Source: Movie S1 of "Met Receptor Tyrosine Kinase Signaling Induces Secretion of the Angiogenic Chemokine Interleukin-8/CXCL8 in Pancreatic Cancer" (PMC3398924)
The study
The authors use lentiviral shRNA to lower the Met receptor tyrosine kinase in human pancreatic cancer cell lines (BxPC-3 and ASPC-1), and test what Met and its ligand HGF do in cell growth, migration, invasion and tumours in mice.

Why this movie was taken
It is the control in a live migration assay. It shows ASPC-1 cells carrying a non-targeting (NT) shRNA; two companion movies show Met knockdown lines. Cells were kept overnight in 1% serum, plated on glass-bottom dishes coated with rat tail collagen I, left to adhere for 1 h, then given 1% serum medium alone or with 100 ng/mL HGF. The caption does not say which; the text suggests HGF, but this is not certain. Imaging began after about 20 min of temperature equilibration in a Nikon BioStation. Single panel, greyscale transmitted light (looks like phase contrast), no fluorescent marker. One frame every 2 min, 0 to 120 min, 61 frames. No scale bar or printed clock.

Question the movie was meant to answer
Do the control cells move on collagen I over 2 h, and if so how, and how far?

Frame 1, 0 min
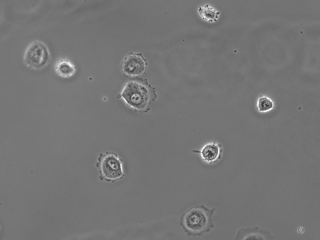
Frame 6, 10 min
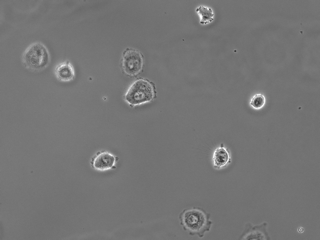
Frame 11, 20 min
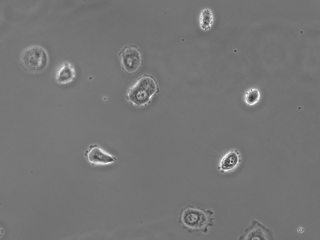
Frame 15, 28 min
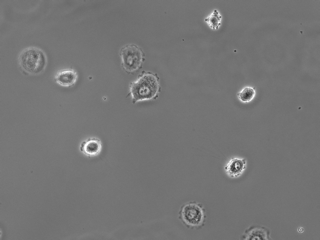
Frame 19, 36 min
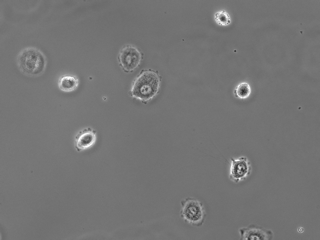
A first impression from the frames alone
Flat cells un-spread and then speed up, each at its own time; cells that stay flat never speed up. Freshly plated cells usually keep flattening on collagen over the first hours. Here four cells that start flat, with visible nuclei, become smaller and brighter, and each starts sustained travel at about the same time. The cell below the pair does so at about 6-10 min, the larger pair cell at about 36-42 min, its neighbour at about 44-56 min and the bottom cell at about 50-60 min. By eye from the contact sheets, the neighbour and the bottom cell each go roughly three times faster afterwards. The two cells that stay flat creep less than about one diameter in 2 h. The summary raised this for one cell with low confidence as a rule; the sheets suggest it holds for every flat cell that can be followed. The staggered timing looks more like a threshold switch in each cell than a shared clock. Myosin II contraction, adhesion weakening or delayed HGF signalling are guesses. The right-hand compact cells show that being small is not enough for persistent travel.

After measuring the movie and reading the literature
Some flat cancer cells shrink as they start crawling
In one control movie, 3 of 6 flat pancreatic cancer cells became smaller and brighter at roughly the time they began to crawl two to three times faster, but shrinking did not come first, and the one comparable cell in each of two Met-depleted movies shrank without travelling.

The first reader saw flat AsPC-1 control cells un-spread and then speed up, each at its own time, with cells that stay flat never speeding up. The tests that went against this come first. The order test fails: shrinkage does not precede travel, and the two coincide only within about eight minutes, speed if anything ahead. The knockdown comparison also fails: the one comparable cell in each companion movie un-spreads without lasting travel. Reporters and HGF controls are not available.

What remains is a coincidence in 3 of 6 flat cells. The bottom cell is clearest: 0.31 to 0.87 px/min, with breaks at frame 28 for speed, 29 for area and 30 for halo. The large pair cell goes from 0.37 to 0.84 (speed frame 19, shape 22, the speed fit being loose), and its neighbour from 0.29 to 0.83 (speed 29, halo 32). The neighbour changes as the large cell runs into it, leaving two independent starts. The cell below the pair was already moving when filming began. The left flat cell stays slow (net 22 px), creeping faster late as it shrinks, and the bottom-edge cell cannot be measured.

The stage is still. Focus is not perfect: two left-side specks lose 20-40% of contrast, but slowly and not in step with the cells.

In the MetKD-5 movie a flat cell falls from a footprint of 987 to 682 and brightens from 39 to 93; its speed reaches 0.40 px/min only while it shrinks, then drops. The MetKD-2 cell is a weaker match, bright from the start and later touching a neighbour. Ring-contour area did not show lasting loss in either. Three of five measurable control cells against none of two is compatible with chance, so Met's role is untested.

The likeliest explanation is an ordinary spread-to-crawling transition with rear retraction; a bright rear edge and retraction fibres are seen in one cell. Contraction and adhesion loss are inferred. HGF was probably present.

The paper plots mean path length only (Figure 2D) and the passages read do not describe onset or shape. The nearest opened paper shows Dictyostelium starting migration by rear retraction; keratocytes slow at high adhesion. What is left as new is a small example in pancreatic cancer cells. The deciding experiment is to score many spread control and knockdown cells, with and without HGF, for un-spreading and travel separately.

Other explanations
1. Contact starts C. For: B and C close from 33 px to ~26 px centre to centre by frames 25-28; C shows a bright edge facing B at frames 22-24 and rounds at 29-33, moving away with B behind. Against: they stay together afterwards. About 0.5, for C only.
2. Centroid shift from one-sided retraction. For: the MetKD-5 cell shows a transient 0.40 px/min that ends with shrinkage. Against: B, C, D travel 54-62 px net after frame 22. Below 0.1 as the whole explanation; likely adds to apparent early onset.
3. Focus drift. For: two left-side specks lose 20-40% of contrast. Against: footprints narrow, and steps fall at different times in different cells. About 0.07.
4. A threshold switch in each cell. For: D's breaks (R2 0.79-0.92). Against: gradual early shrinkage in D, no start in A, reversal in H; two independent starts cannot separate a threshold from random onset. About 0.1.
5. Weak adhesion, stress or pre-mitotic rounding. Against: persistent travel, no division seen. About 0.15, not excluded.

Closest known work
Nearest: PMC5863766 (passages read). Dictyostelium starts migration by rear retraction (repellent) or front protrusion (attractant). Same: migration can begin with rear retraction. Different: organism, cue, seconds rather than tens of minutes.
PMC3086868 (passages read): keratocyte area rises with adhesion strength and speed is biphasic; cells crossing from medium to high adhesion slow down. Same: strongly adherent, larger cells are slower. Different: adhesion is imposed, fish cells.
PMC10165398 (passages read): partial adhesion loss triggers actomyosin-dependent rounding with retraction fibres; no travel result in the passages read.
PMC6635457 (passages read): ERK-RSK promotes myosin contractility and motility; mechanism only.
PMC3459943 (passages read): EGF makes gastric carcinoma cells spread and ruffle within minutes, the opposite early change.
PMC10584351 (search opening only): amoeboid pancreatic cancer cells with ROCK-myosin II.
Yam et al. 2007 on keratocyte motility initiation is recalled only; the id tried was unavailable.
Left as new: a few AsPC-1 cells on collagen I, probably in HGF, un-spreading over minutes to tens of minutes as lasting travel begins, and two knockdown cells un-spreading without it.

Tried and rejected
Whole-frame phase correlation for drift and darkest-spot tracking gave meaningless values; template matching replaced them. Label propagation merged touching cells; halo-stripped inner area was noisy. Ring-contour area fails for J, for C after contact, and for the MetKD-5 cell, where it shows 373->~310->401 and so no lasting loss, because dark ruffles lie outside the ring; the watershed footprint was used there. The MetKD-2 ring area likewise shows no clear loss (261->~228->282) and its later footprint depends on the split from its neighbour. Unsplit footprints merged neighbours. A 'speed leads halo' claim was dropped. No pixel size is given, so no um values are stated.

